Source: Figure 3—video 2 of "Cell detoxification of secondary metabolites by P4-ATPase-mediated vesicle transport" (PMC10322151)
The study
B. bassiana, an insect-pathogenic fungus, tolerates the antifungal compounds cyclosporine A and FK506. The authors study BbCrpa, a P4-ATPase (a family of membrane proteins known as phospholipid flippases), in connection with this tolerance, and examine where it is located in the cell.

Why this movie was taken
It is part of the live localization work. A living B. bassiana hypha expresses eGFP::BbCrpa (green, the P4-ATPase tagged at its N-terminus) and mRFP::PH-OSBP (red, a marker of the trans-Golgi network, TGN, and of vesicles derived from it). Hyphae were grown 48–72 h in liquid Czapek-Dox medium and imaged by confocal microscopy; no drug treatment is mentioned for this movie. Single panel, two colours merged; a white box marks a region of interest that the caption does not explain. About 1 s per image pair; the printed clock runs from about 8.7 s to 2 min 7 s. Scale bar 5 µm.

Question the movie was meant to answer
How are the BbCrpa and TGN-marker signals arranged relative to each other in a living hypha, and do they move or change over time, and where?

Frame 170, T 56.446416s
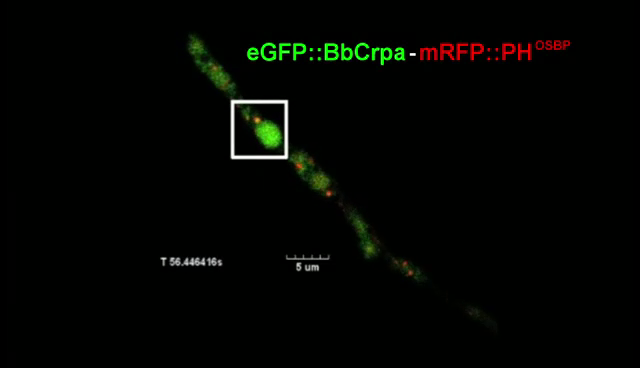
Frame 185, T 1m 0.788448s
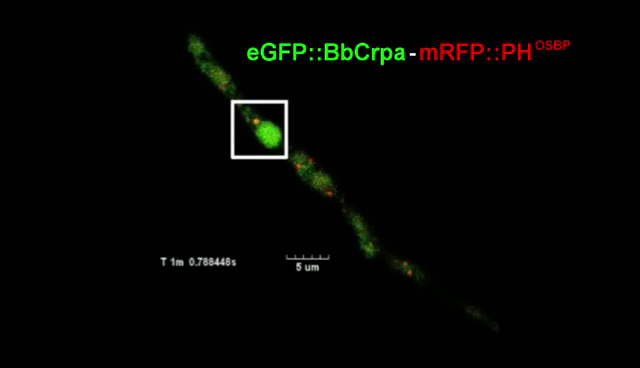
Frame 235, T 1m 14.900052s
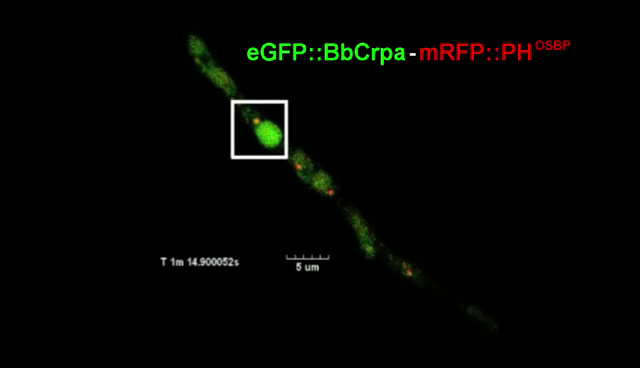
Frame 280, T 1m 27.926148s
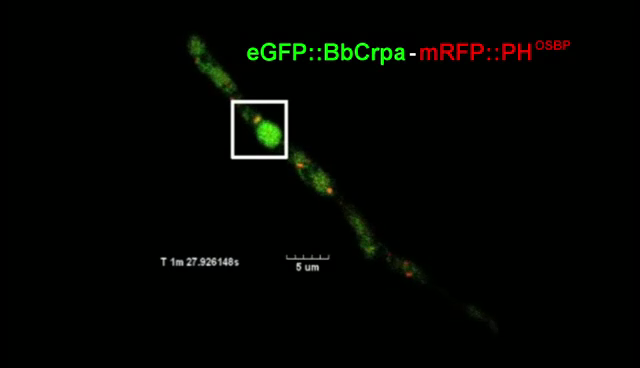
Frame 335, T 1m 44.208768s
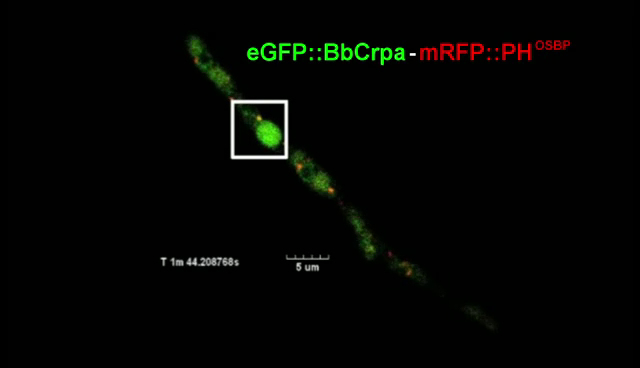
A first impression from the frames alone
A docked TGN-type punctum becomes richer in BbCrpa before its inward jump. Seen: the punctum changes from marker-dominated to nearly balanced over about a minute. The notes put the BbCrpa-to-marker rise at about 40% by 1 min 44 s, before it overlaps the bright body. It also becomes more compact. Inference: flippase may accumulate in place as a late Golgi element matures, flippase may be exchanged at a contact with the body, or marker-bearing membrane may be shed selectively. If composition changes before the quick step, composition could license movement onto the vacuole. Overlap with glow from the bright body and mRFP bleaching are the main alternatives. The near-constant distance from the body and the different behaviour of a punctum in the next segment argue against both.

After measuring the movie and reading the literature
One Golgi-type spot gains flippase beside a vacuole
In one living fungal cell, a single Golgi-type spot beside a large vacuole became about 20-40% brighter for a tagged lipid-flipping protein while its red marker faded about 10%, before it moved onto the vacuole; whether this repeats or matters for the move is untested.

What cannot be settled comes first: this is one spot in one hypha (1 of 1), in one focal plane. The paper's only other movie uses a different red dye, and its boxed spot became less green, not more, just before reaching the vacuole (0 of 1). No rule can be drawn.

Within that limit, the change is there. A red- and green-labelled spot sits about half a micrometre from a vacuole filled with eGFP::BbCrpa. After subtracting a fitted vacuole profile, its green/red ratio is about 0.6-0.7 until 55 s and 0.94-0.95 by 88-104 s. Without any subtraction the ratio still rises 38-43%, at every aperture tried and in the half facing away from the vacuole. Green itself rises 43% with subtraction but only 18-26% without; red falls 10-15%, about what bleaching gives in the vacuole. Glow is ruled out: the ratio was lowest when the spot was closest, and the rise holds at matched distance. The spot did not tighten during the rise.

Controls are mixed. The nearest bright spot is flat or slightly falling. A second gains green but gains red equally. A third, dim and distal, rises 9% raw and 30% after local subtraction, so the docked spot may not be alone. Faint spots drift because red fades or arrives.

The simplest explanation is delivery of BbCrpa to one late-Golgi element, as in Golgi maturation (about 0.5). The main rival is a separate green body in the same blurred spot (about 0.27); steady centroids and co-fluctuating colours argue against it, but the other movie shows such an overlap. Contact exchange is possible: green's midpoint at 61 s follows closest approach (46-53 s) and the loss of a neighbouring spot at 56-57 s, with no red gain. These causes are inferred, not seen. The ratio is level for 10-15 s before the step at 105 s; that composition permits the step is untested.

Figure 3L shows this spot going from orange to yellow, but legend and retrieved text mention only colocalization and transport into the vacuole. Nearest known work is sequential arrival of TGN proteins on single yeast cisternae (PMC6703704). What is left as new is one example involving a P4-ATPase beside a vacuole. Many aligned tracks, FRAP and swapped fluorophores are needed.

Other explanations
1) A separate BbCrpa-rich structure entering the same unresolved spot, or a focus/chromatic shift favouring green: about 0.27. For: the other movie shows such overlap, with the red spot later leaving a green blob behind. Against: steady centroid offset and positively correlated short-term red/green fluctuations (r = 0.64).
2) Exchange at contact with the vacuole or the neighbouring punctum: about 0.12. For: closest approach 46-53 s, neighbour lost between 56.2 and 57.3 s, green midpoint 61 s. Against: no red gain when the neighbour goes; single coincidence.
3) Bleaching or loss of red marker alone, with ordinary fluctuation in green: about 0.08. Red loss gives roughly 10-15% of the ratio; raw green gain is 18-26%.
4) Vacuole glow: about 0.03; excluded by a check distance matching and a check far-half test.

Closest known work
Nearest, PMC6703704 (opened by keyword): yeast TGN proteins arrive and leave single cisternae in sequence. Same: two-colour composition change in place. Different: no P4-ATPase in the listed proteins, no following to a vacuole. Left as new: one example of a P4-ATPase rising on a TGN-marked spot beside a vacuole in a filamentous fungus.
PMC7338053 (opened by keyword): yeast prevacuolar compartments stay by the vacuole and deliver cargo by kiss-and-run; there cargo leaves the spot.
PMC11567898 (opened by keyword): ARF1 compartments shed ARF1 and mature into recycling endosomes; no flippase or vacuole step in matches.
PMC8571369 (opened by keyword): plant ALA1/ALA7 move toxins to vacuoles by vesicles; no punctum ratio in passages seen.
PMC12458367, PMC6691344 (opened by keyword): maturation kinetics, no flippase match. PMC5338921 and PMC11867701 seen as abstracts only.

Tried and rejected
First crops missed the box and were discarded. Rejected as sole causes: vacuole glow, saturation, bleaching, repeated frames, converging offset spots. Not supported: compaction during the rise; fusion with the neighbour (no red gain). Automatic punctum picking caught labels, so controls were chosen by eye. The first track of the other movie jumped to another spot and was replaced. My first summary that only the docked spot gained green was too strong: B gained green with red, and C may have gained it after annulus subtraction. After-step ratios not interpreted, because of overlap.

